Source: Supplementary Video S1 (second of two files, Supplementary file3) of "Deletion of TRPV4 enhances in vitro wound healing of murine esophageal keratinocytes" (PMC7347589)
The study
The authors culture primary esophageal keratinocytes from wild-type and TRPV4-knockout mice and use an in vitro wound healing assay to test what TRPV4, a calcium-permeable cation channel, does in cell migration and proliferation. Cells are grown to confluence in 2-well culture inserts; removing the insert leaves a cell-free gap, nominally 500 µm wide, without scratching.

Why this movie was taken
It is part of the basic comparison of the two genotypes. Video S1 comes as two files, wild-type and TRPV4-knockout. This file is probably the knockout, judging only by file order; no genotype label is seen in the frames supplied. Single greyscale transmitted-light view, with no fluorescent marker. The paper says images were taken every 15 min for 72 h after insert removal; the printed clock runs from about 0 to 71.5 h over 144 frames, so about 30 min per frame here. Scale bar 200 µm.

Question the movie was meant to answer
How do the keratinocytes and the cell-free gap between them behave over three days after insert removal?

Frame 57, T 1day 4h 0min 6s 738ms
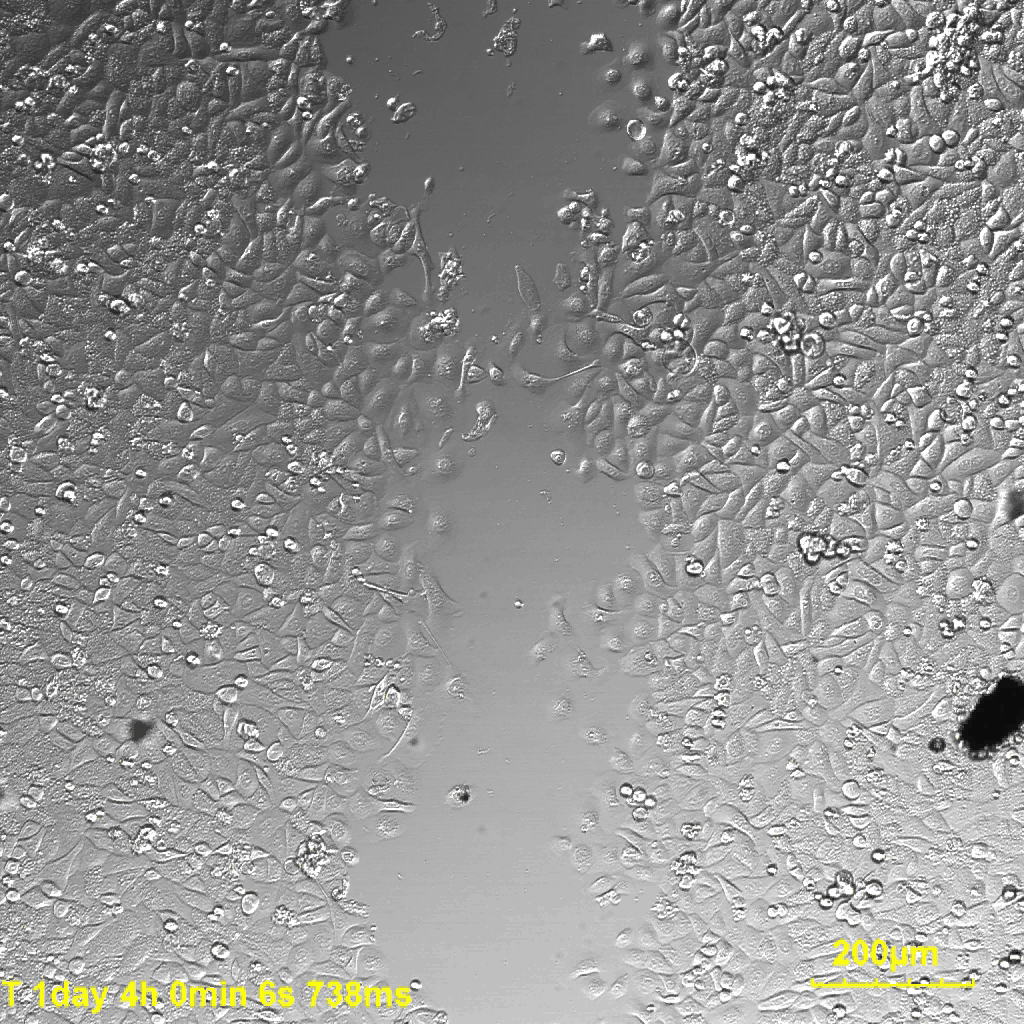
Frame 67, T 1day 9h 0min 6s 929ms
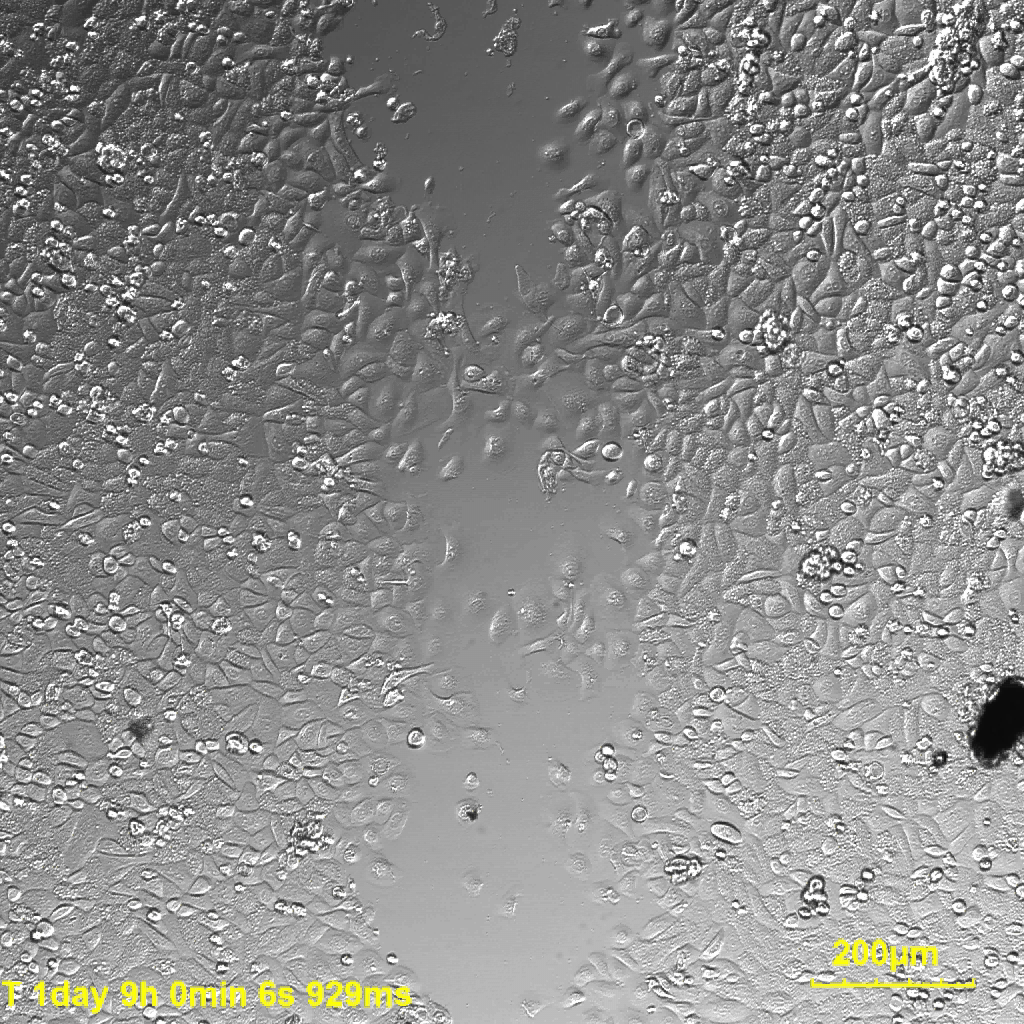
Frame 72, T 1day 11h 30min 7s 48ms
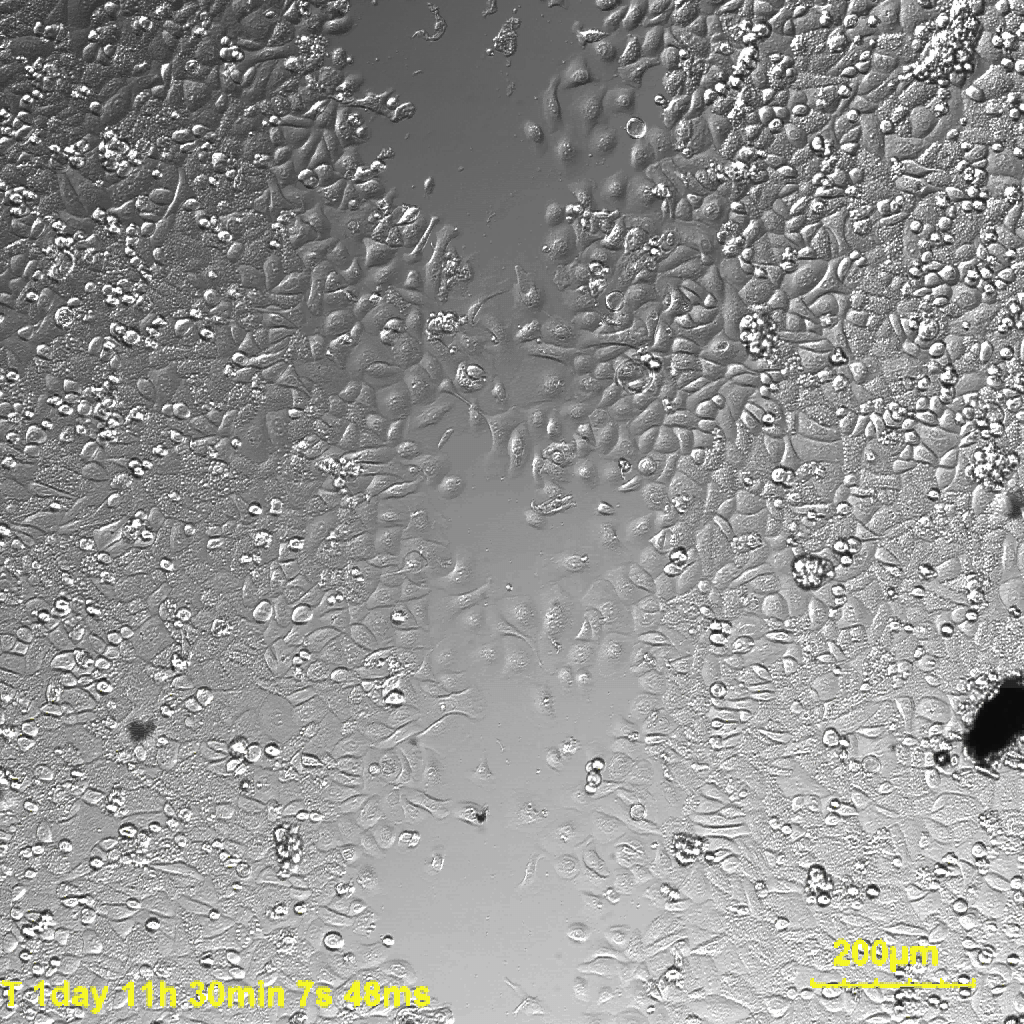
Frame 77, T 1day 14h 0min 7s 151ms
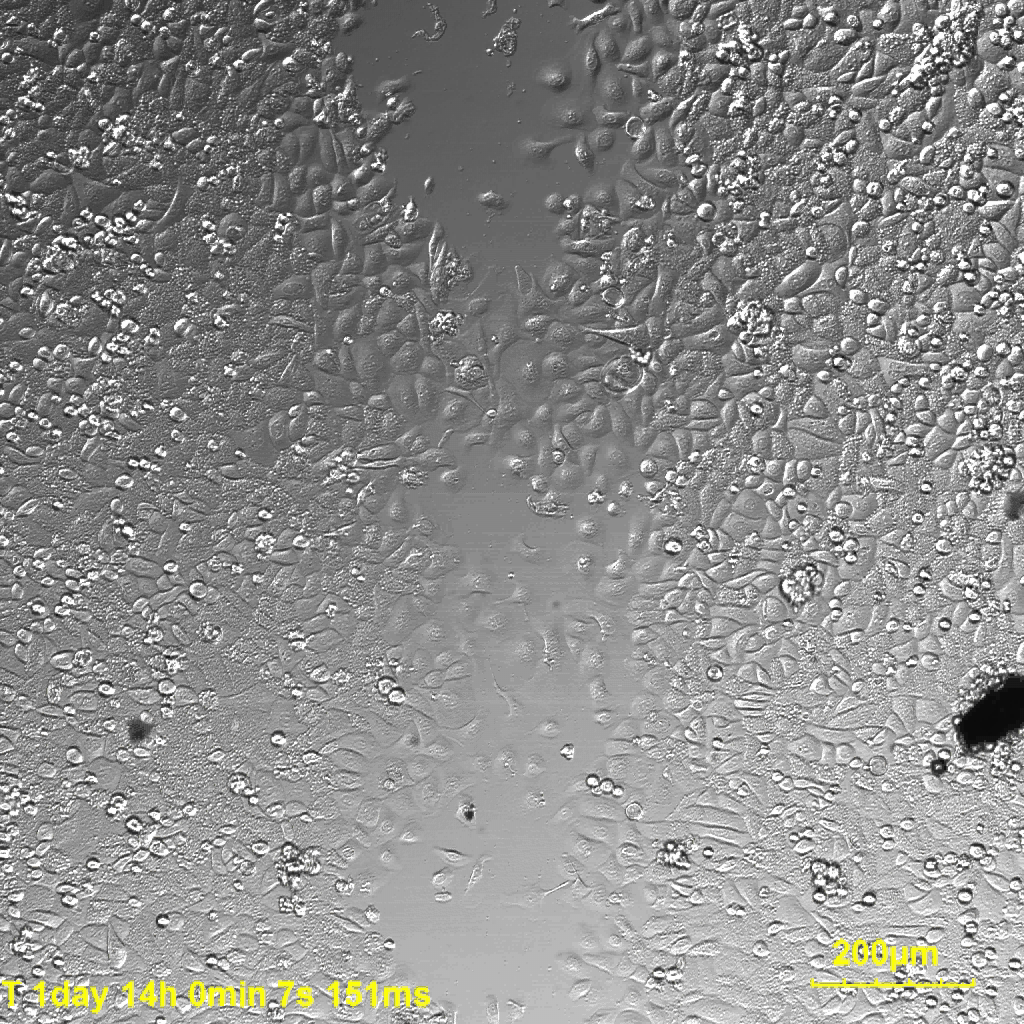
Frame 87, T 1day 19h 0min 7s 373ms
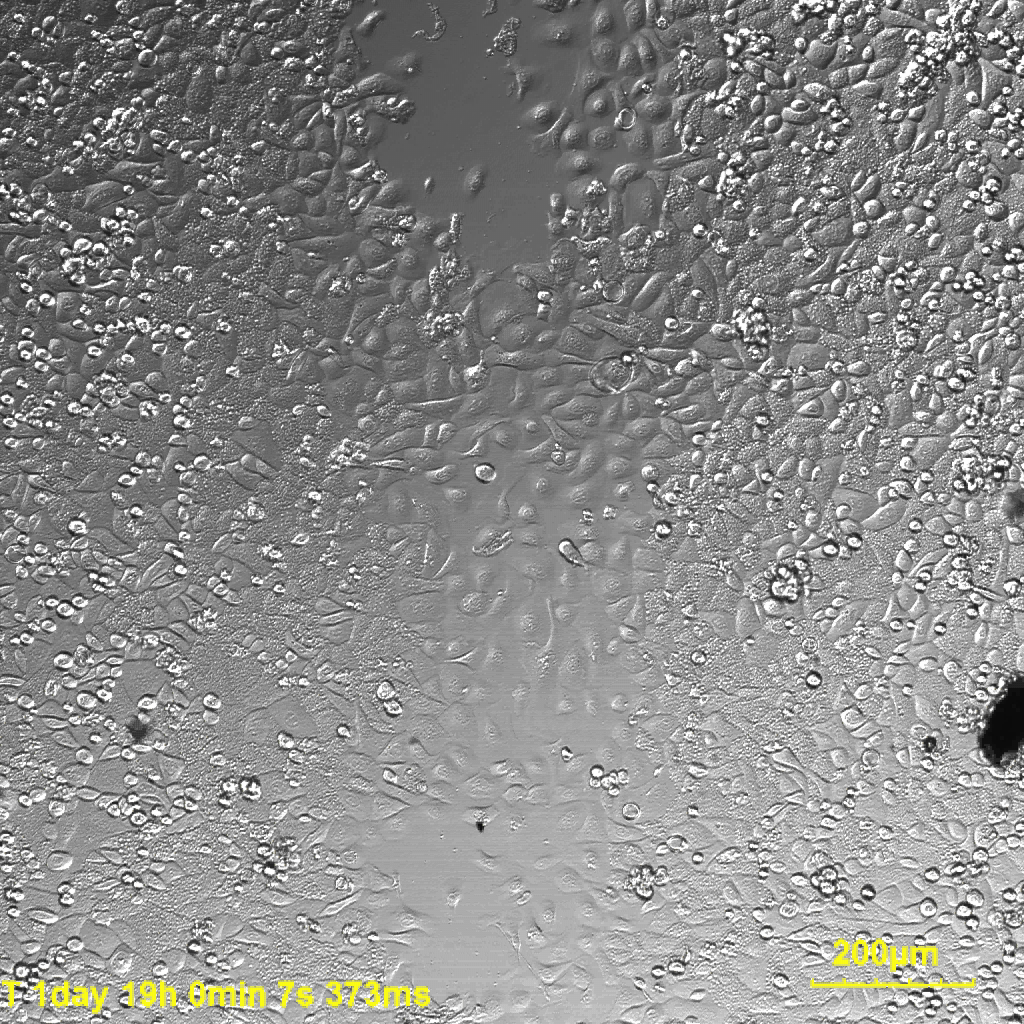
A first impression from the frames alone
A coarse granular surface texture spreads over many cells of the old sheet but largely spares cells that crawled into the gap. Early frames show mostly smooth, cobblestone cells with visible nuclei and only a few stippled cells. From roughly 24-31 h the close-ups show more stippled patches, and by about 40-46 h they cover much of the right sheet interior. Cells on the newly covered ground stay mostly smooth with readable nuclei, so the texture marks where the old border was. The notes describe single cells switching late in the movie, but not this earlier tissue-scale change. The strong build-up of round cells comes afterwards, mostly after about 45 h. Inference: older, crowded cells may enter a blebbing, vesicle-rich or early stratifying state that precedes rounding or shedding. Surface debris is an alternative.

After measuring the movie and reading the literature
Old cell sheet turns grainy; gap cells lag
Over about two days the original sheets of mouse gullet cells take on a coarse grainy look while ground newly covered by crawling cells turns grainy later and less completely, in both movies of the paper, which fits ordinary ageing or differentiation of a crowded culture but is not proven to be that.

Mouse esophageal keratinocytes were grown to confluence in two blocks, the insert was lifted, and the gap was filmed for three days. The first reader saw the old sheets become coarsely grainy while cells crawling into the gap stayed smooth. That pattern is real. In this file all 32 old-sheet bands measured became more than half grainy by 34.5 h; of 14 gap bands only 6 did, after 61 h, and 8 never did. At 40 h the grainy fraction climbs from 0.11 to 0.78 within about 100 µm, at the old border. Debris fixed to the dish lost only 9% of its contrast while the sheet's texture rose 2.3-fold, so focus is not the cause. The score also responds to crowding and cell edges, and it rises gradually from the start.

The companion movie, the other genotype, shows the same rise in its old sheets, from 0.13-0.15 to about 0.67 at 48 h. One movie each cannot say whether genotype changes the amount.

What the grains are is less sure. In one companion field they fill a large flat cell to its outline and leave a clear oval like a nucleus. In 12 random grainy spots per movie, however, such an oval was visible in 1 of 12 and 0 of 12. Grains inside flattened cells remain my first choice; blebs or material on or below the old sheet is a live rival.

Two parts of the first reading change. The sparing of gap cells is partial and fades, since grains reach new ground later. And grains are not shown to come before rounding: round cells do appear in grainy places, but running time backwards gives nearly the same association.

The simplest account is that a sheet grown for 72 h before filming, with serum withdrawn, ages or begins to differentiate, and newer ground follows. Stress from spent medium cannot be separated. Part of the lag may just be time since covering: one gap band turned 31.5 h after it was covered, within the sheet's own range.

The paper neither describes nor measures this; its Figure S3 shows flat stippled cells at 48-72 h without comment. Elsewhere, unfed confluent keratinocytes are reported to flatten and turn granular (PMC3441704), and post-confluent rat keratinocytes include large granular differentiating cells (PMC8184862). Only the placing at a former gap border is new. Tracked cells, density-matched cultures, and keratin 13, involucrin, lipid and membrane stains would settle it.

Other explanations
1) Stress or degeneration from spent, serum-free medium or imaging, about 0.2: same look, not separable here; medium and light are shared with gap cells, so it needs crowding as well. 2) Blebs, debris or matrix on or under the old ground, about 0.2: fits the straight old-border step, the continuous patches and the rarity of visible nuclei; against it, grains also appear on new ground (6 of 14 gap bands over half) and the pattern is poorly kept over 30 min in main (best-match correlation 0.31-0.36 vs 0.25-0.27 unrelated). That persistence test is weak: smooth areas score only 0.36-0.47, and companion grains persisted better in 2 of 3 frames tested (0.43-0.44). 3) Focus or optics, under 0.03. 4) TRPV4-specific effect, under 0.05: present in both files, but with one movie each, a difference in amount is not testable.

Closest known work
Nearest: PMC3441704 (opened by word search): human epidermal, oral and ureteral keratinocyte monolayers; when not fed for 48 h the cells 'began to flatten, the cytoplasm becoming more granular and gray'; dense monolayers also release cells into the medium. Same: granular flattening of confluent keratinocytes beside shed cells. Differs: human cells, low calcium, no gap, no position or time course. PMC8184862 (opened by word search): post-confluent rat epidermal keratinocytes differentiate spontaneously and include 'large granular differentiating' cells; other species and tissue, no wound. PMC9076855 (opening only): confluence is a standard in vitro keratinocyte differentiation model. Left as new: only the placing of the change at a former gap border in mouse esophageal cells; not found in searches 27-29, 33-35, 37.

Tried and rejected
Counting bright grain maxima: saturated, could not tell edges from grains. Round-cell prediction: forward association rejected by the time-reversed control. Grain persistence by patch correlation: too weak to decide. Companion debris as a focus control: too little debris, pattern decorrelated, so no focus control for that file. Random-spot check for nucleus-sparing grains: 1 of 12 and 0 of 12, which lowered my probability for grains inside cells.

